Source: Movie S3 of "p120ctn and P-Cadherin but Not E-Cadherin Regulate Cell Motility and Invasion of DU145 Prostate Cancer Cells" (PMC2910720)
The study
The authors use small interfering RNA (siRNA) to deplete p120-catenin (p120ctn) and other adherens junction proteins in two human epithelial cell lines, DU145 (prostate cancer) and MCF10A (mammary epithelium), and examine cell-cell contacts, migration and, in DU145, invasion.

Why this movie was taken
It is the control for the MCF10A migration experiment, to be compared with a matching movie of p120ctn-depleted MCF10A cells. The cells were transfected with a non-targeting control siRNA, reseeded sparsely, and filmed from about 56 h after transfection. It is a single panel of phase-contrast time-lapse microscopy (10x or 20x objective, 37°C, 5% CO2) with no fluorescent marker. One image was taken every 10 min; the printed clock (h:min:s) runs from 00:00:00 to 15:50:00 over 96 frames. The printed scale bar is 50 µm. In the study, individual cells were tracked in such movies to measure migration speed.

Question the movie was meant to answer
How do control MCF10A cells move over about 16 h, and how are they arranged relative to one another during that time?

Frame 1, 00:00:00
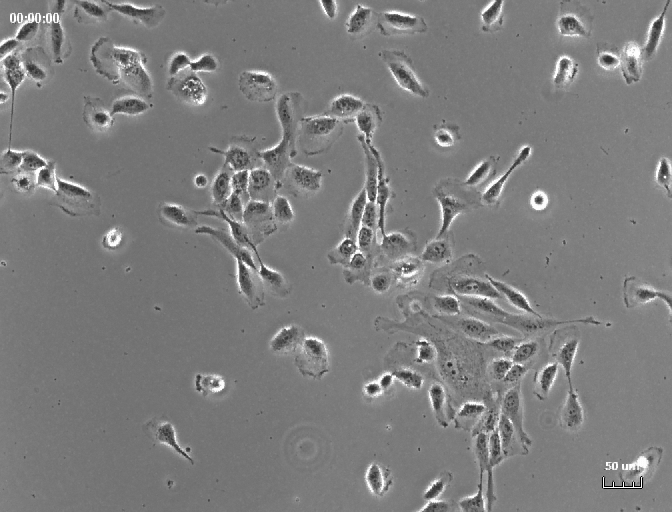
MCF10A cells are non-tumorigenic mammary epithelial cells that crawl well when sparse, yet bind their neighbours through E-cadherin. Inside each cell, p120ctn holds the cadherin tail and, as other work shows, protects the complex from endocytosis and tunes Rho and Rac (PMC11532153), so it can influence both adhesion and the actin machinery of crawling. The non-targeting siRNA should leave p120ctn in place, making this the baseline: how fast cells travel, and whether they do so alone or joined.

At this moment the population is partly assembled. Some cells sit alone or in pairs, while others have gathered into loose islands and elongated files, with nuclei packed closely in the island interiors. Phase contrast shows cells touching but cannot show whether junctions are mature. Many cells look polarized for migration, with a thin, fan-like lamella facing open substrate and a narrow tail behind; long, thin processes still link some neighbours, probably tails or contacts stretched as the cells pulled apart. One very large, thinly spread cell with prominent nucleoli lies within the biggest island and may be polyploid or senescent. The few round, bright cells are weakly attached, either in mitosis or dying; later frames should distinguish these. Direction and speed cannot be judged yet.

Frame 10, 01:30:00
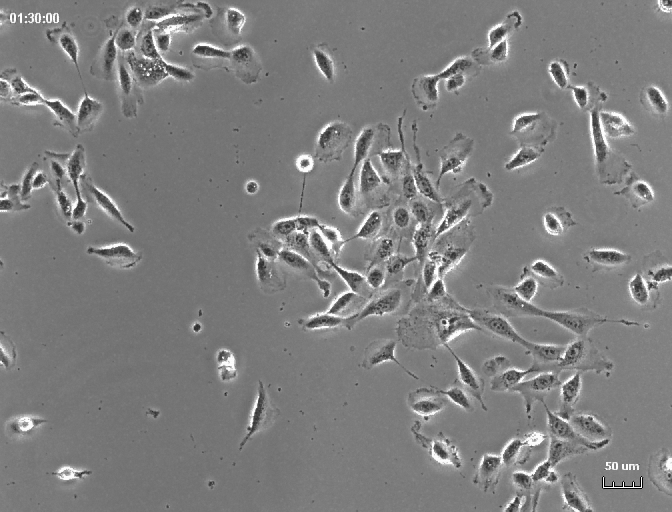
The MCF10A cells are migrating and changing neighbours rapidly, yet they keep returning to contact. The two central groups close the gap between them and merge into one loose network, while outlying cells form chains and regroup within tens of minutes. The whole view shifted by about 55 µm in the first 10 min, so that displacement shared by cells and debris is not migration. Against stationary debris, the giant cell crawls roughly 60 µm into the merging group between 0:10 and 1:30, turning its lamella toward the group as its footprint narrows.

A fan-shaped cell pulls its tail into a thin tether to a neighbour, which is gone by 1 h, suggesting that actomyosin pulling exceeded that attachment. Such turnover fits weak or immature cadherin contacts despite presumably intact p120ctn.

The bright, round cell seen at the start was mitotic: it splits into two by 20 min, and its daughters soon spread and pull apart along a thin bridge. Two others round later and divide by 0:30 and 1:20. Another cell has since rounded up on a long thread, probably a retraction fibre; its fate is still open.

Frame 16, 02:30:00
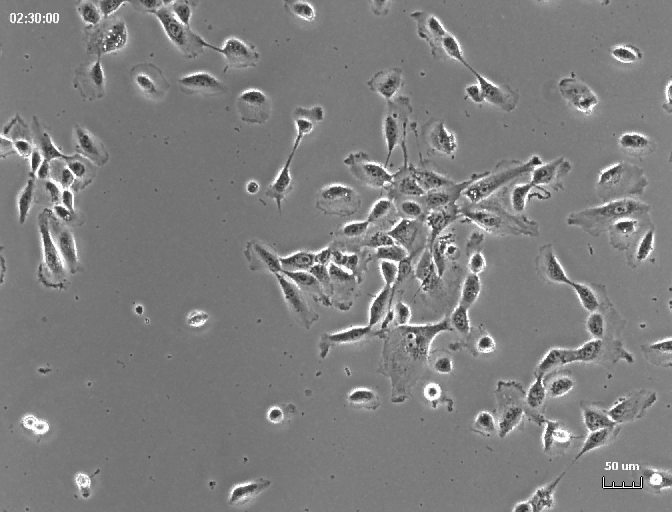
The network is remodelling rather than consolidating, as MCF10A cells drop some contacts and keep others. Two stretched cells had bridged the giant cell's group and the file beyond it. Between about 2:00 and 2:10 the bridge gives way, and both cells shorten toward the giant cell, stacking into a column at its edge. Actomyosin tension probably overcame the weaker junctions or substrate adhesions, while those on the giant cell's side held. That cell swings its lamella toward newly open substrate, with concave edges suggesting tension between its attachments.

Proliferation continues alongside migration. The cell rounded on the long thread was mitotic: it divides by 1:40, and its daughters respread roughly along the thread, still joined by a thin link. In other cells, retraction fibres are known to guide division and respreading. A group member also rounds, divides by 2:00 and flattens among its neighbours, while an isolated cell divides by 2:20. Mitosis therefore needs no neighbours, and daughters can rejoin a group. A newly rounded cell near the giant cell is unresolved.

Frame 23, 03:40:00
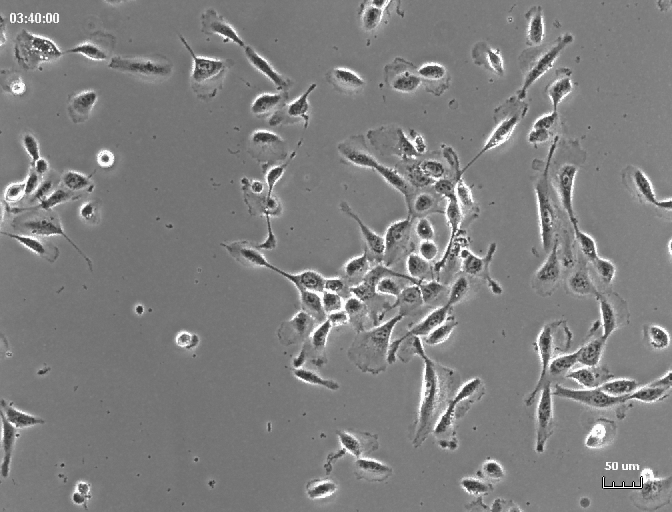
The MCF10A network is losing some links while neighbouring chains assemble, so even control cells remain exchangeable members. The giant cell, to whose side contacts had held at the earlier break, now leaves. After 3:00 it narrows, elongates and crawls into open substrate, with its tail still reaching back to the group, so those attachments were not permanent.

Across the group's far edge, a cell stretches toward a broadly spread neighbour, then loses that side between 3:20 and 3:30. It recoils, briefly rounds and lies along the group by 3:40. This resembles the earlier bridge failure and probably reflects stored actomyosin tension. The spread neighbour joins a long file, whereas another departing cell stays tethered by a thin process.

The rounded cell near the giant cell was mitotic, dividing by 2:50. Two group members follow, one by 3:00 and, apparently, one by 3:40. The first pair respreads while still touching the group, so division adds members as migration removes them.

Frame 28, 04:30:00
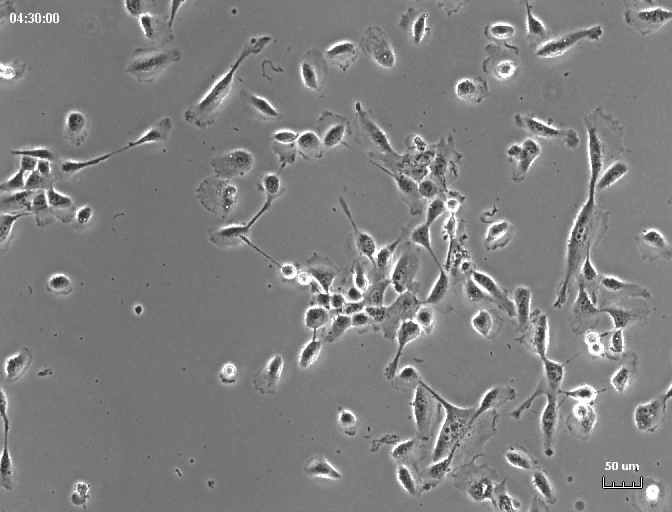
The MCF10A population is moving links between its chains, so connectivity survives while partners change. The tail binding an upper chain to the central group lets go by 3:50 and its owner recoils into a round, ruffling cell, again as if stored tension were released. Across the opposite gap, group and file cells crawl toward each other and make contact by about 4:20–4:30. The giant cell has not fully left: its long tail still ends on a small cell beside the group, and an apparent migrant from the group's edge settles next to it.

Division continues. A solitary round cell splits by 3:50, and its daughters crawl apart along a thin bridge; a cell at the group's edge divides by 4:10. Several crowded cells round almost together around 4:00, then many flatten as small, packed cells. Some were probably mitotic, though shared contraction could also round them. One, at the end of a taut tether, looks like a pair by 4:30, so rounding does not necessarily sever links.

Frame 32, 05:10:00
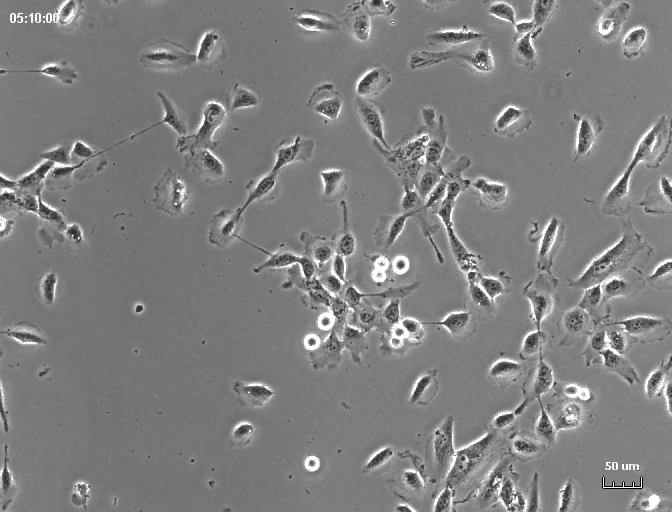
The MCF10A network trades links for free cells again, while a new cluster of mitoses opens its edge. By 4:40 the strand joining the central group to the upper chain gives way. The released cell rests against the group, then crawls off behind a broad lamella, paying out a thin tether. A stretched corner of the lower group also lets go, and its former partner becomes a solitary, fan-fronted migrant. These breaks again suggest pulling that exceeds local adhesion. Other links stretch without failing: a departing cell stays joined to the left-hand island by a thread roughly 100 µm long.

A tailed group member rounds by 4:40, leaving its foot stuck to the substrate, and divides by 5:00. Two neighbours at the upper edge round together and lose visible contact with the group; one has divided by 5:10. Other round cells remain unresolved. The tethered apparent pair respreads with its tether intact, supporting the idea that some links survive rounding, though these two neighbours show others do not.

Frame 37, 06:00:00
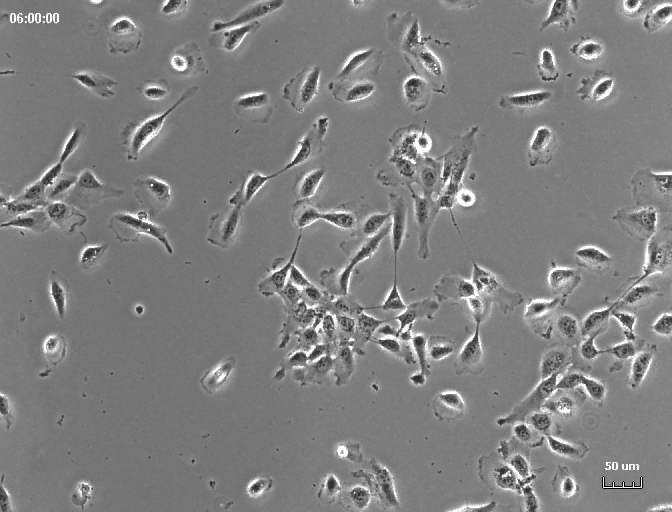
MCF10A division now helps rebuild contacts that migration keeps breaking. The pair that rounded out of the group's edge was mitotic: the second cell also divides by 5:20, and all four daughters elongate by 5:30. One sister pair crawls apart with a thin link still between them, and by 6:00 the lower sister is wedged into the group while the upper remains across the gap. A persisting midbody bridge or retraction fibre could form that link, so it need not be a new cadherin junction. Two round cells on the group's other side also divide by about 5:30, and their progeny flatten into its packed edge.

Older links fail meanwhile. The fan-fronted migrant's thin tether to the central group is gone by 5:20, and that cell crawls away and makes contact with the granular cluster by about 5:50. The tether from the respread pair to the three-cell chain lasts longer, thinning to a thread at 5:30 and gone by 5:50, while the chain's cells stay in line. The long left-hand thread comes off its owner by 5:30 and disappears by 5:50. The strand above the granular cluster thins to a thread as that cluster spreads. Two newly rounded cells in the upper group remain unresolved.

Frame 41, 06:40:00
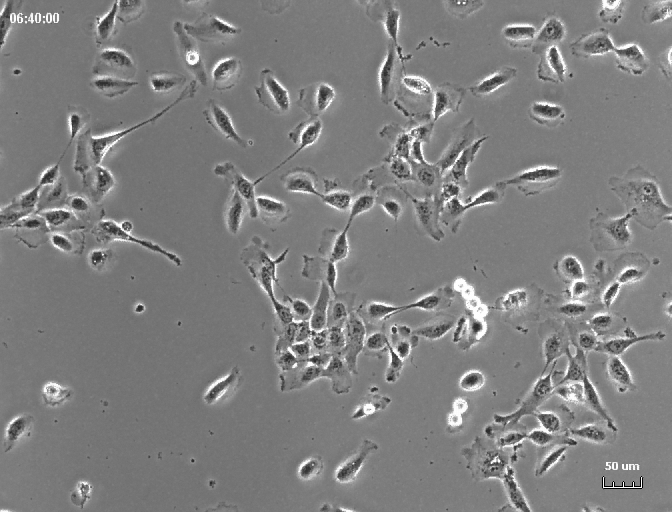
Mitosis now takes apart the granular cell's cluster while the MCF10A network loses several long tethers. The cell below the cluster lets go by 6:10. The neighbour above it reaches toward a process from the upper group, but both cells attached to the granular one then round; by 6:30 they are spheres and by 6:40 four daughters sit in a row. The attempted contact is lost as that neighbour rounds, so the touch had not become a stable link. The granular cell ends up separated except for a fine thread. A solitary cell rounds by 6:20 and divides by 6:40.

The strand from the upper group fades, leaving fragments, probably retraction fibres. Two taut links above the central group fail by 6:10, yet a file of cells there now forms a continuous route to the upper chain, and the group's core looks more compact. Meanwhile, a migrant from the right-hand network covers roughly 80 µm and settles against the new daughters. Of the two unresolved round cells, the outer one apparently divided by 6:30; the other's fate is unclear.

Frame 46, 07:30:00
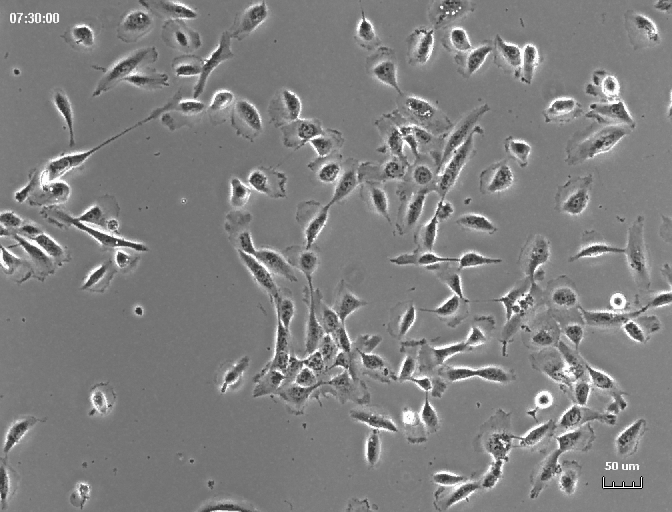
MCF10A mitosis separates the granular cell's partners only briefly, because the daughters respread and bind again. By 7:00 the four daughters have flattened into a chain that reaches the granular cell, so the cluster's breakup was temporary. The granular cell then elongates and joins the right-hand network, and a broad-fronted cell above it makes contact. By 7:30 only a thin, taut tether runs back to the daughter chain, so the renewed link is being stretched as the partners move apart.

A round cell beside that chain divides by 7:10, and a solitary one by 7:00. The latter's daughters elongate end to end, while an earlier sister pair crawls in opposite directions along a bridge that is no longer evident by 7:30. This probably combines midbody-linked cytokinesis with traction-driven separation.

A bright body below the central group persists without dividing, suggesting a dying or weakly attached cell. The file to the upper chain survives, whereas the left-hand island fragments, leaving one cell with a tail over 100 µm long.

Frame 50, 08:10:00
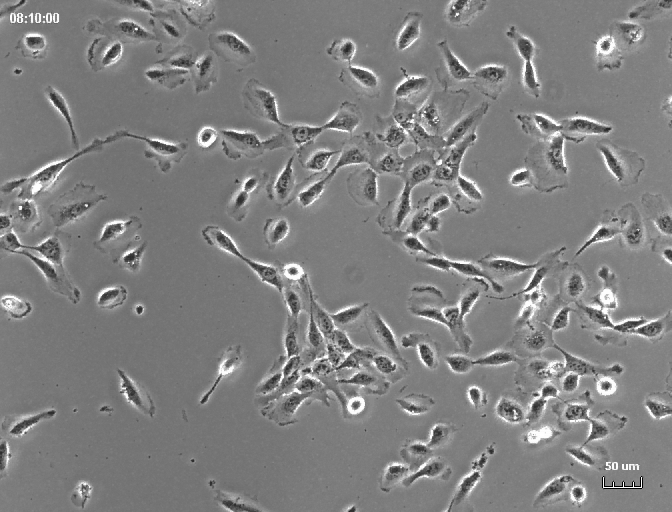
The MCF10A network swaps one long connection for another. The file joining the central group to the upper chain parts, leaving a clear gap by 8:10, and the cell at the group's free end rounds. Meanwhile, cells from the daughter chain and the broad-fronted neighbour line up, forming an almost continuous route from the upper group to the right-hand network. The taut tether ends freely by 8:10, so the connection shifts to another contact as that thread releases. The granular cell contracts into a narrow, bright body; whether it is entering mitosis, detaching or dying is unclear.

Division remains frequent. Two round cells in the right-hand network divide by 7:40 and 7:50. Another rounds at 7:50 with threads to both neighbours, loses them by 8:00 and divides by 8:10, so retraction fibres or residual contacts can briefly outlast rounding. A solitary cell divides by 8:00, and its daughters elongate end to end within ten minutes, probably combining rapid readhesion with traction away from their bridge.

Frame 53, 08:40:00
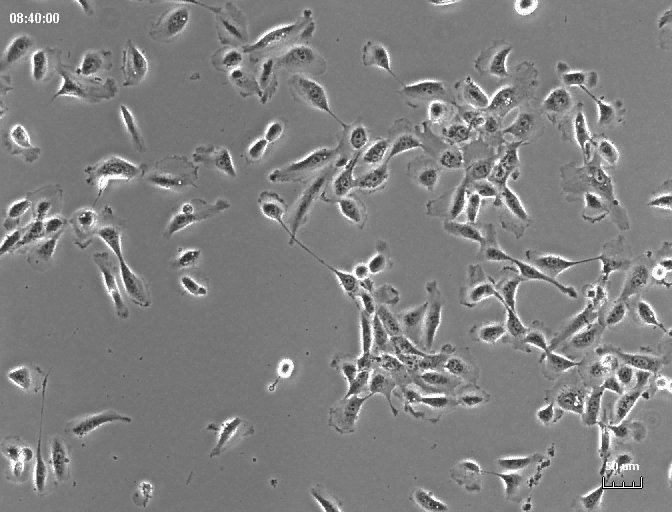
The MCF10A cells restore contacts on two fronts. The trio left of the right-hand network reaches an elongating neighbour pair and forms a connected file by 8:40. From the upper chain, a cell extends into the recently opened gap, with its tip at the stretched tether of the central group's outermost cell; overlap alone cannot prove a junction. The route from upper group to right-hand network persists, but only through a drawn-out process. On the left, the long strand lets go by 8:20 and recoils into its owner, probably releasing tension. The view jumps after 8:30, so that shared shift is not migration.

The round cell at the central group's free end divides by 8:30 without breaking its chain, and another at the lower edge divides by 8:20 and respreads. Three more divide elsewhere by 8:30. A tailed solitary cell rounds without yet dividing. Beside the granular cell's persistent bright remnants, a cell elongates; whether it is the granular cell respreading or a neighbour is unclear.

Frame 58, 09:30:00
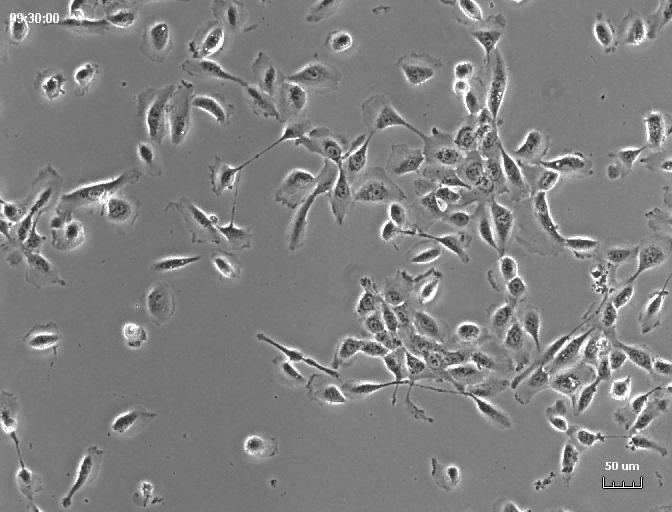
The MCF10A cells replace stretched, failing links with shorter cell-to-cell routes, so the groups become better joined although few partners persist. The central group's outermost cell loses its long tether to the group by 8:50; its shortened tail now ends against the tip of the upper-chain cell that had reached across, so it trades one partner for another. The drawn-out process reaching the right-hand network lets go by 9:00, its owner recoiling into a compact body, again suggesting stored tension.

A small cluster led by a broadly spread cell crawls to the upper group and contacts it by about 9:20–9:30, forming an arc to the right-hand network. A second file now runs downward from the upper group, and the trio's neighbours close much of the gap to the central group.

The tailed round cell divides by 8:50, and its daughters elongate toward the central group. Another sister pair elongates beside the upper chain; cells there are now strung on a tether about 100 µm long. A round cell above the upper group divides by 9:30. The granular remnants neither divide nor respread, favouring dead material.

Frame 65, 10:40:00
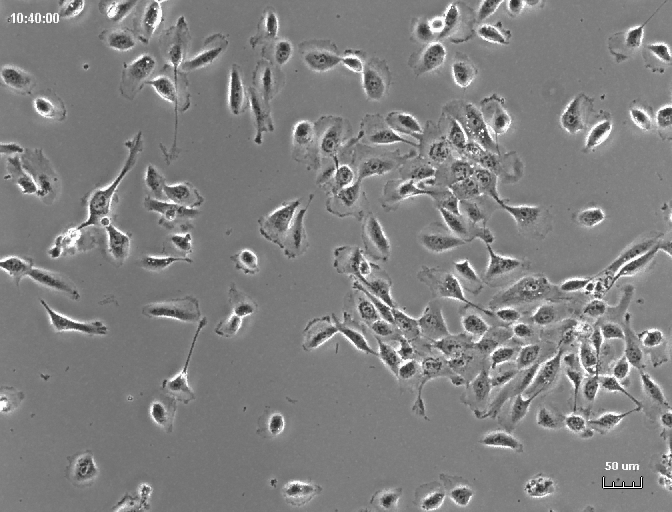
The MCF10A cells fuse two groups while other links fail: contact is growing locally, not everywhere. The gap between the central group and the right-hand network fills with spreading, inward-moving cells, forming an almost continuous patch by 10:20. The broadly spread cell that had completed the arc keeps its lamella toward the network, drags its tail off the upper group by about 10:00 and flattens into the patch's edge. The arc therefore gave way within an hour, probably because traction toward the network exceeded adhesion behind. Upper-group cells then crawl after it; one, still tethered behind, has its fan almost at the patch by 10:40.

The upper chain comes apart. Its roughly 100 µm tether is gone by 9:50, and a cell from its far end briefly touches the upper group's edge around 10:00 before losing it.

Cells round and divide by 9:50 in the right-hand network and by 10:30 beside the left-hand island. Interior cells remain distinct and keep rearranging, so proximity need not mean mature junctions.

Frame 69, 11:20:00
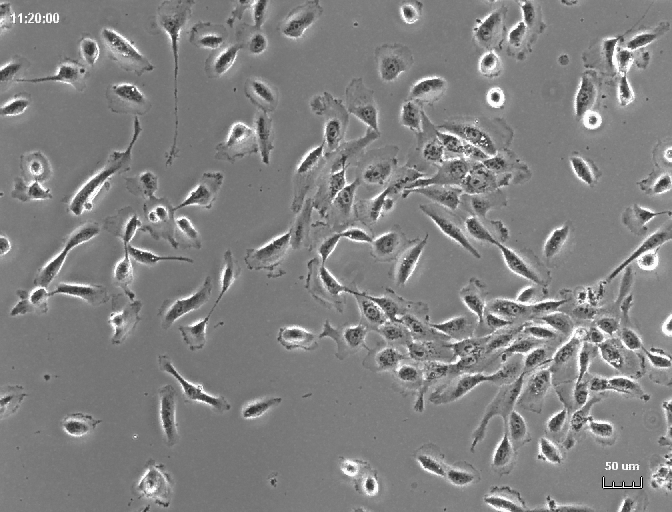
The MCF10A cells now join the upper group to the lower patch along two sides. The upper-group cell that was crawling toward the patch and its neighbours form a file touching it by about 11:10–11:20. On the left, elongated cells make a second, nearly continuous route around an enclosed, mostly open space. Meanwhile the cell at the patch's left tip detaches by 11:00 and becomes solitary.

Left of these groups, a long cell led by a thin process narrows, then pulls its rear off its neighbours between 11:10 and 11:20, leaving a blunt end. A lone, rounded cell travels roughly 80 µm to a loose cluster and elongates there without dividing, so rounding does not always mean mitosis. Another cell drags a tail about 150 µm long that ends in a small branched foot and contacts no neighbour; substrate adhesion, probably through integrins, must hold it. Some earlier tethers may likewise have resisted through substrate rather than cadherin bonds.

Below the groups, a rounded cell divides by 11:20; several round cells at the upper right remain unresolved.

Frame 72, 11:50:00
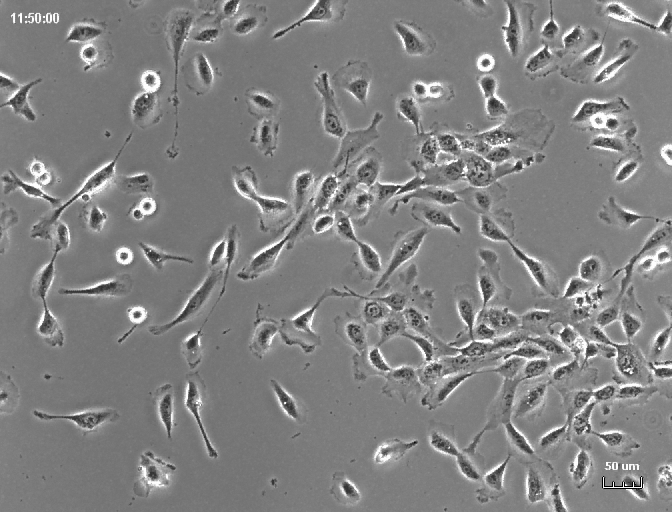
The MCF10A cells undo one of the two routes between the upper group and lower patch within ten minutes, so proximity there did not become a lasting junction. By 11:30 the left-hand cell has pulled away from the upper group; it fans out while a long process still ties it to the patch. The right-hand file holds but thins. Inside the patch, cells part around a smooth-edged hole by 11:40, suggesting tension within loosely joined cells.

The loose cluster on the left disperses. One member crawls toward the upper group behind a fan, stretching a tether that is gone by 11:50, and ends up paired with a partly rounded cell that flattened without dividing. Two former cluster members are now rounded and unresolved.

At the upper right, two round cells divide by 11:40, and one daughter pair lies end to end by 11:50. A cell above the upper group rounds by 11:30 and divides by 11:50; another at the far left does the same, so migration and mitosis keep reshuffling partners together.

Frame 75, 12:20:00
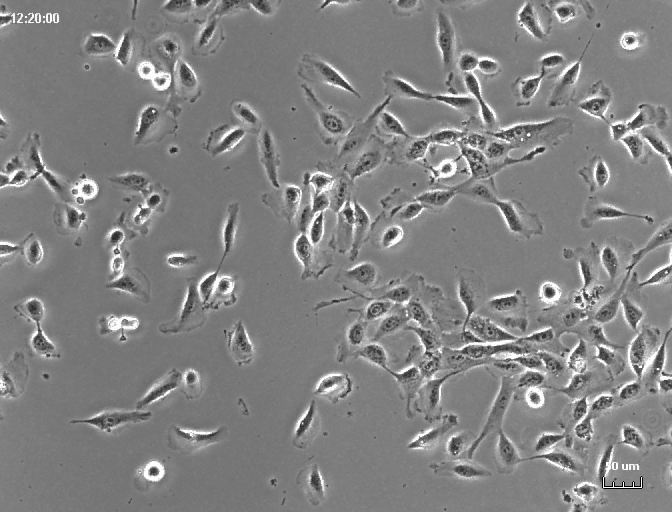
The MCF10A cells now break the remaining right-hand route between the upper group and the lower patch. It parts by 12:00, and the upper cell's end broadens over open substrate. On the left, the tethered cell hangs from a bent, thinning process until 12:20, when it is free and a branched stub remains at the patch.

The long tail ending on no neighbour also snaps by 12:00. Its terminal bulb stays in place as the cell shortens, supporting the idea that substrate adhesion held it.

Other contacts re-form: the long cell below the upper group reaches an elongated pair by 12:10, then its rear lets go and it rounds against them behind a ruffling edge.

The two rounded former cluster members on the left were mitotic: both divide by 12:00. A third round cell beside them divides by 12:10, keeping its old tail as a likely retraction fibre. Two more divide near the top by 12:00 and 12:20. A cell inside the upper group rounds while thin threads still reach its neighbours; its fate is unresolved.

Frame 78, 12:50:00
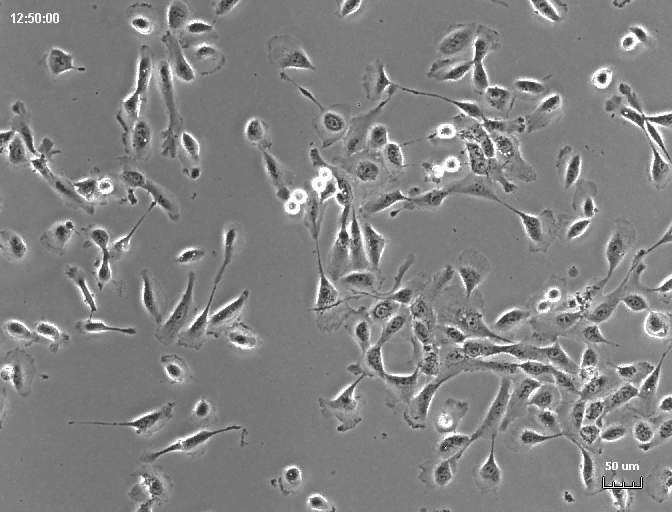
The MCF10A cells rebuild the left-hand route between the upper group and lower patch within half an hour of its loss. A cell at the upper group's lower edge crawls down by 12:30, drawing out a thin tail still attached above, and its broad front overlaps the old branched stub by 12:40–12:50. Beside it, elongated group cells also close on the patch. A solitary cell below reaches the patch too and keeps a process on it as it spreads outward. Overlap again cannot prove new cadherin junctions.

Mitosis accompanies this reconnection. Two cells at the upper group's left edge round by 12:30 and divide by 12:50, as does the thread-linked cell inside the group, resolving it as mitotic. Earlier left-hand daughters respread by 12:30, then elongate apart along a thin link. In contrast, the cell that had rounded against the elongated pair flattens beside them without dividing, more consistent with contraction after rear release. A broad cell at the upper group's right edge shortens by 12:40, probably retracting its far end.

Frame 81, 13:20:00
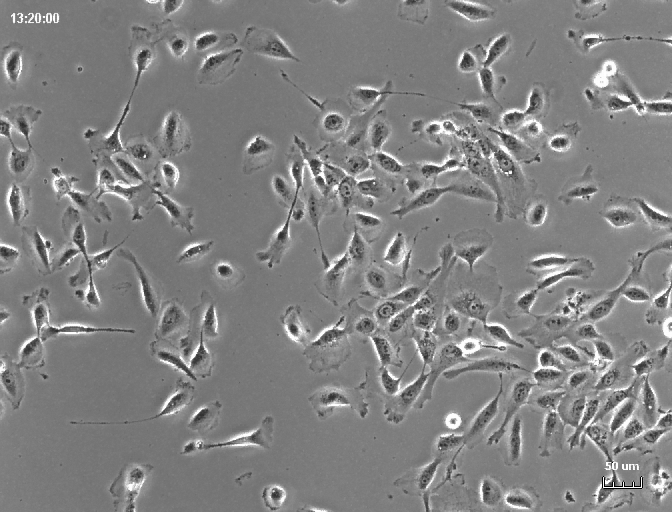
The MCF10A cells replace a failing bridge with followers, so the groups stay linked while the cells between them change. By 13:00 the cell that rebuilt the left-hand route has lost its tail to the upper group; it then fans away from the patch. Group cells behind it crawl down and nearly fill the gap by 13:20. The cell on the upper group's right arm also drops its thinning process by 13:10 and apparently moves to the patch.

The solitary cell below loses its process on the patch by 13:00, rounds behind ruffles and respreads without dividing by 13:20, fitting release of tension. Around the patch's hole, the lower cell shortens, leaving a thin thread across the opening, probably under tension.

Mitosis again produces migrants: one daughter beside the upper group crawls downward on a stretched stalk, and a pair at the upper right separates along a beaded, roughly 80 µm link. A round cell nearby divides by 13:20, whereas one below the patch remains unresolved.

